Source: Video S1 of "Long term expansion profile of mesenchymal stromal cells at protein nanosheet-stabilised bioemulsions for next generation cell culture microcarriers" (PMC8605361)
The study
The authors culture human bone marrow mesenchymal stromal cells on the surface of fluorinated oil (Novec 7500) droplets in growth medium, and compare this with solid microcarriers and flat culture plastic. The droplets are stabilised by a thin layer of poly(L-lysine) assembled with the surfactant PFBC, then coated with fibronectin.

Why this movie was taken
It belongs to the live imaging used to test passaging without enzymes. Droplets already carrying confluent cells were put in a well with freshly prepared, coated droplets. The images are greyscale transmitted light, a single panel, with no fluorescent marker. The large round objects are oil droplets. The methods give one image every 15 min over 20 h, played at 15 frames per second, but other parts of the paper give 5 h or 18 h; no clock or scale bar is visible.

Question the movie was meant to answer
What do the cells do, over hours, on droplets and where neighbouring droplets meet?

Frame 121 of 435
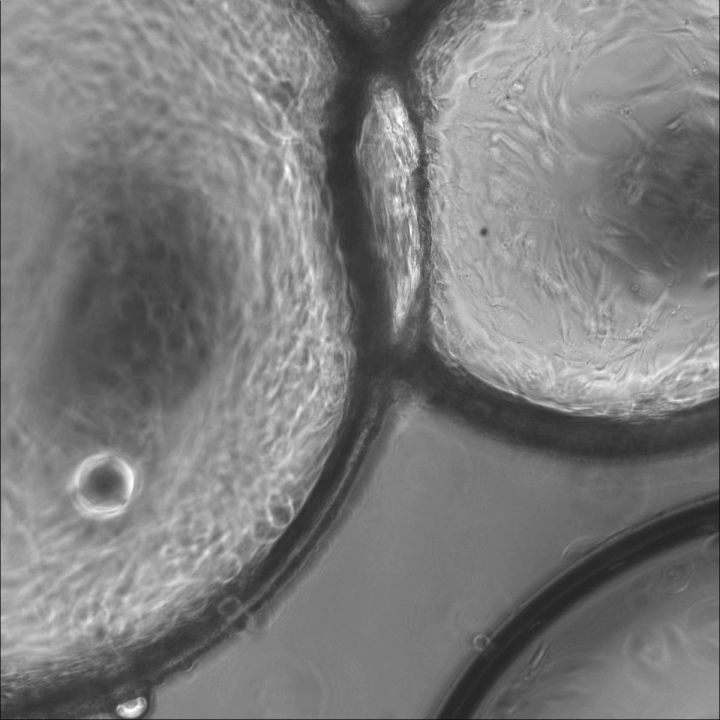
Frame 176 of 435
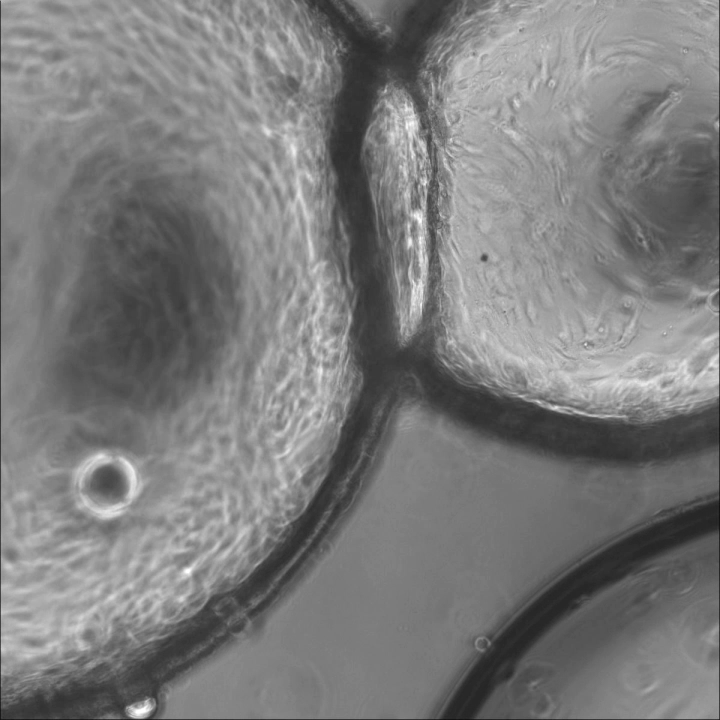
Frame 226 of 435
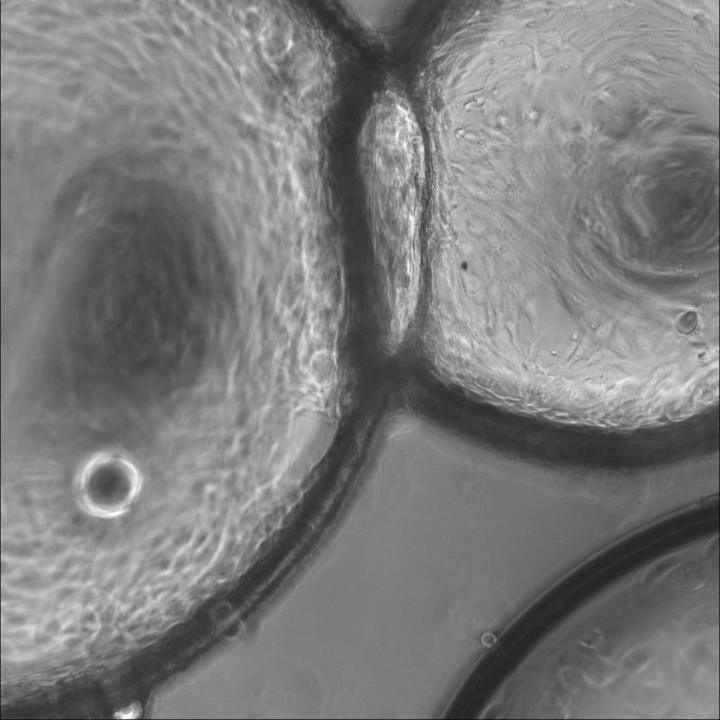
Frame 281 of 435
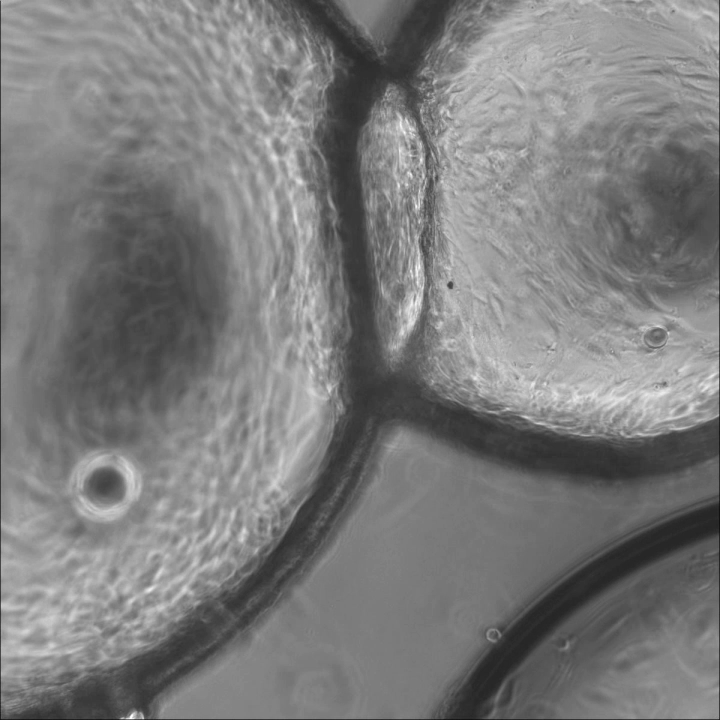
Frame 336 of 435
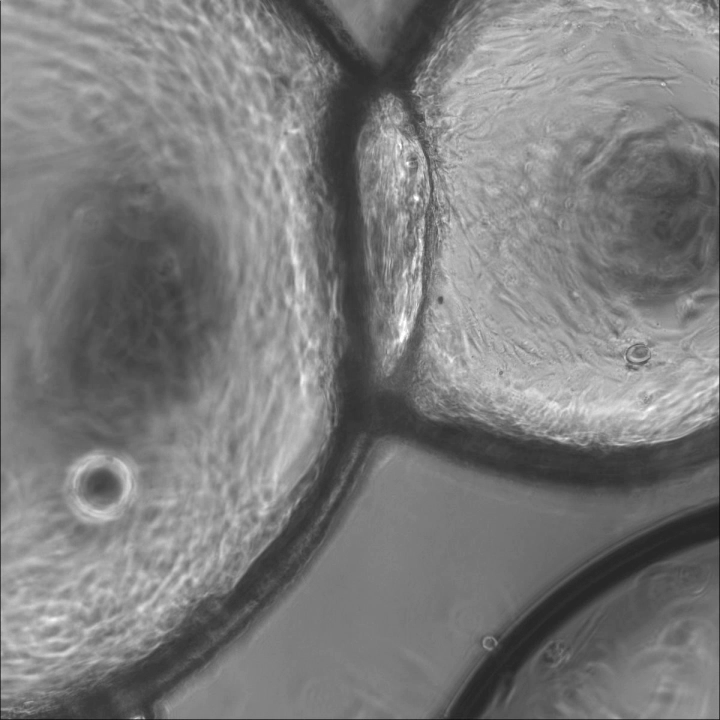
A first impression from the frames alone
The cell layer streams toward the contact and lower rim faster than its droplet moves, and not at one speed. Seen: the speck and rounded body both move toward the contact and lower rim. They travel well beyond the displacement of the droplet outline, and motion continues after the outline has nearly stopped (frames 391-431). The second round body, unused in the notes, also moves inward and toward the contact. The crowded droplet shows no comparable sweep. Inference: either the droplet rolls under cell traction, or a coherent stromal sheet (with or without its nanosheet) flows over liquid oil. A sheet able to slide over a fluid core would be an unusual mode of collective migration, because the substrate skin could move with the cells. Projection on a sphere alone makes speeds differ, so unequal speed does not by itself exclude rolling.

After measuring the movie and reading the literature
Cell coat sweeps around a nearly still droplet
Over roughly 15 hours, the stem-cell coat on one oil droplet travels around it much further than the droplet outline moves; whether the whole droplet surface turns or the coat slides over it cannot be told from these images.

On the right-hand droplet, one of two well-seen cell-bearing droplets, the cell coat does travel past its own outline. The movie holds 87 distinct images. From about image 24 the coat moves down and slightly left at 2-3 px per image: 292 of 294 tracks go down, against 322 of 593 on the crowded left droplet, which is the in-frame control. The speck moves 91 px and the ring body 120 px, against 40-45 px for the lower rim. The rim stops near image 75 but cells keep going. Before image 24 the coat moves down, then up; steady flow starts before the brightness step at image 28. Stage drift is excluded.

The cause is untested. Speed is greatest at mid-height and low at both rims, and objects enter at the upper and far side. This looks like a turning sphere at roughly 3 degrees per hour, and I hold turning the likelier reading, at about one half. Three results speak against simple rigid turning: a free smooth flow fits better (7.6-8.0 against 8.5-10.5 px), the fitted geometry is poorly determined, and the contact side is faster than the droplet centre. The droplet acts as a lens, so these could be optical. The first reader's refutation, one rotation fitting all tracks, was not met; nor was sliding shown. Relative motion of neighbours is near tracking error and cannot exclude many cells crawling one way.

In the second movie, one of two cell-bearing droplets shows a related event. An embedded ring body moves 115 px in thirty images while the right outline moves about 8. It is not plain block motion: the free edge changes shape and a dark clump moves only about 10 px, which favours sliding or retraction there, unless the clump is lens shading. The large droplet has no lasting direction.

The authors show both movies in Fig. 3. They mark the bulge in S1 and read the receding edge in the second movie as transfer of cells; neither turning nor streaming was found in the text or in the supplement text returned. Bare area might therefore overstate transfer, an inference only.

The nearest paper opened, PMC7984227, shows stromal cells bridging and deforming perfluorocarbon droplets. PMC11468436 shows this same skin tearing under cells and PMC10039078 shows rotating spheroids. What is left as new is a live example on a large oil droplet. Bleached marks in the skin, oil tracers and cell-free droplets would decide.

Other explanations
1. Coat, with or without its protein skin, slides or retracts over the interface: about 30%. For: rotation misfit and contact-side speed peak in S1; in mmc3 the free edge becomes notched and one dark clump moves only about 10 px in images 30-60 while the ring body moves 115, so that coat does not move as one rigid body (unless the clump is fixed lens shading, untested). PMC11468436 reports skin fracture and retraction. Against: in S1 flow runs along the contact with slow speed at both rims; in mmc3 leftward speed is highest mid-droplet (31-34 px per 8 images at x 120-200) and not clearly at the free edge.
2. Many cells crawling the same way over a fixed skin: about 15%. For: 22 um/h is ordinary crawling speed (established knowledge); neighbours on right and left droplets shift relative to each other equally (5.9 and 5.7 px per 10 images), near tracking error, so this neither proves a block nor excludes crawling. Against: speck and round bodies are carried too, though they may ride on cells.
3. Drift, refocus or medium disturbance: about 5%. The left droplet's satellite stays within about 10 px. Steady flow starts near image 24, before the brightness step at image 28, and lasts to the end. Drift is excluded; a passive mechanical cause is not.

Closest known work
Nearest: PMC7984227 (opened, passages). Human stromal cells on perfluorocarbon droplets bridge droplets, stretch the interface to tear shapes and gather in the centre of a droplet 'bouquet', attributed to interface contraction. Same: cells and liquid interface move together. Differs: no passage returned on turning or streaming.
PMC11468436 (opened, passages): same poly(L-lysine)/PFBC skin; cell forces fracture it and cells retract, leaving gaps of hundreds of um. Differs: retraction, not travel around a droplet.
PMC10039078 (opened, passages): mammary spheroids of radius 15-40 um rotate as a whole, with velocity waves beyond rigid rotation. Differs: solid spheroid in gel, far smaller.
PMC9869332 and PMC10565825 (opened): related bioemulsions; no passage on droplet rotation.
PMC5485050 (not opened, listed).
Left as new: live, persistent travel of a stromal coat around an oil droplet beyond its outline, in 1 droplet here and a related case in mmc3. The search covered 10 queries.

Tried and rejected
My first draft called the mmc3 motion a block; the added test does not support that, so it is withdrawn. Also withdrawn: neighbour motion as evidence for a block (near tracking error), and a still coat in the first third (it reverses). Circle fits to the rim were unstable (rms 15-25 px). Automatic inner-rim detection jumped, as did automatic free-edge detection in mmc3. Lag-4 mapping was too noisy. Speck positions after image 72 discarded. Lower-right droplet gave only 3-10 tracks, no control.

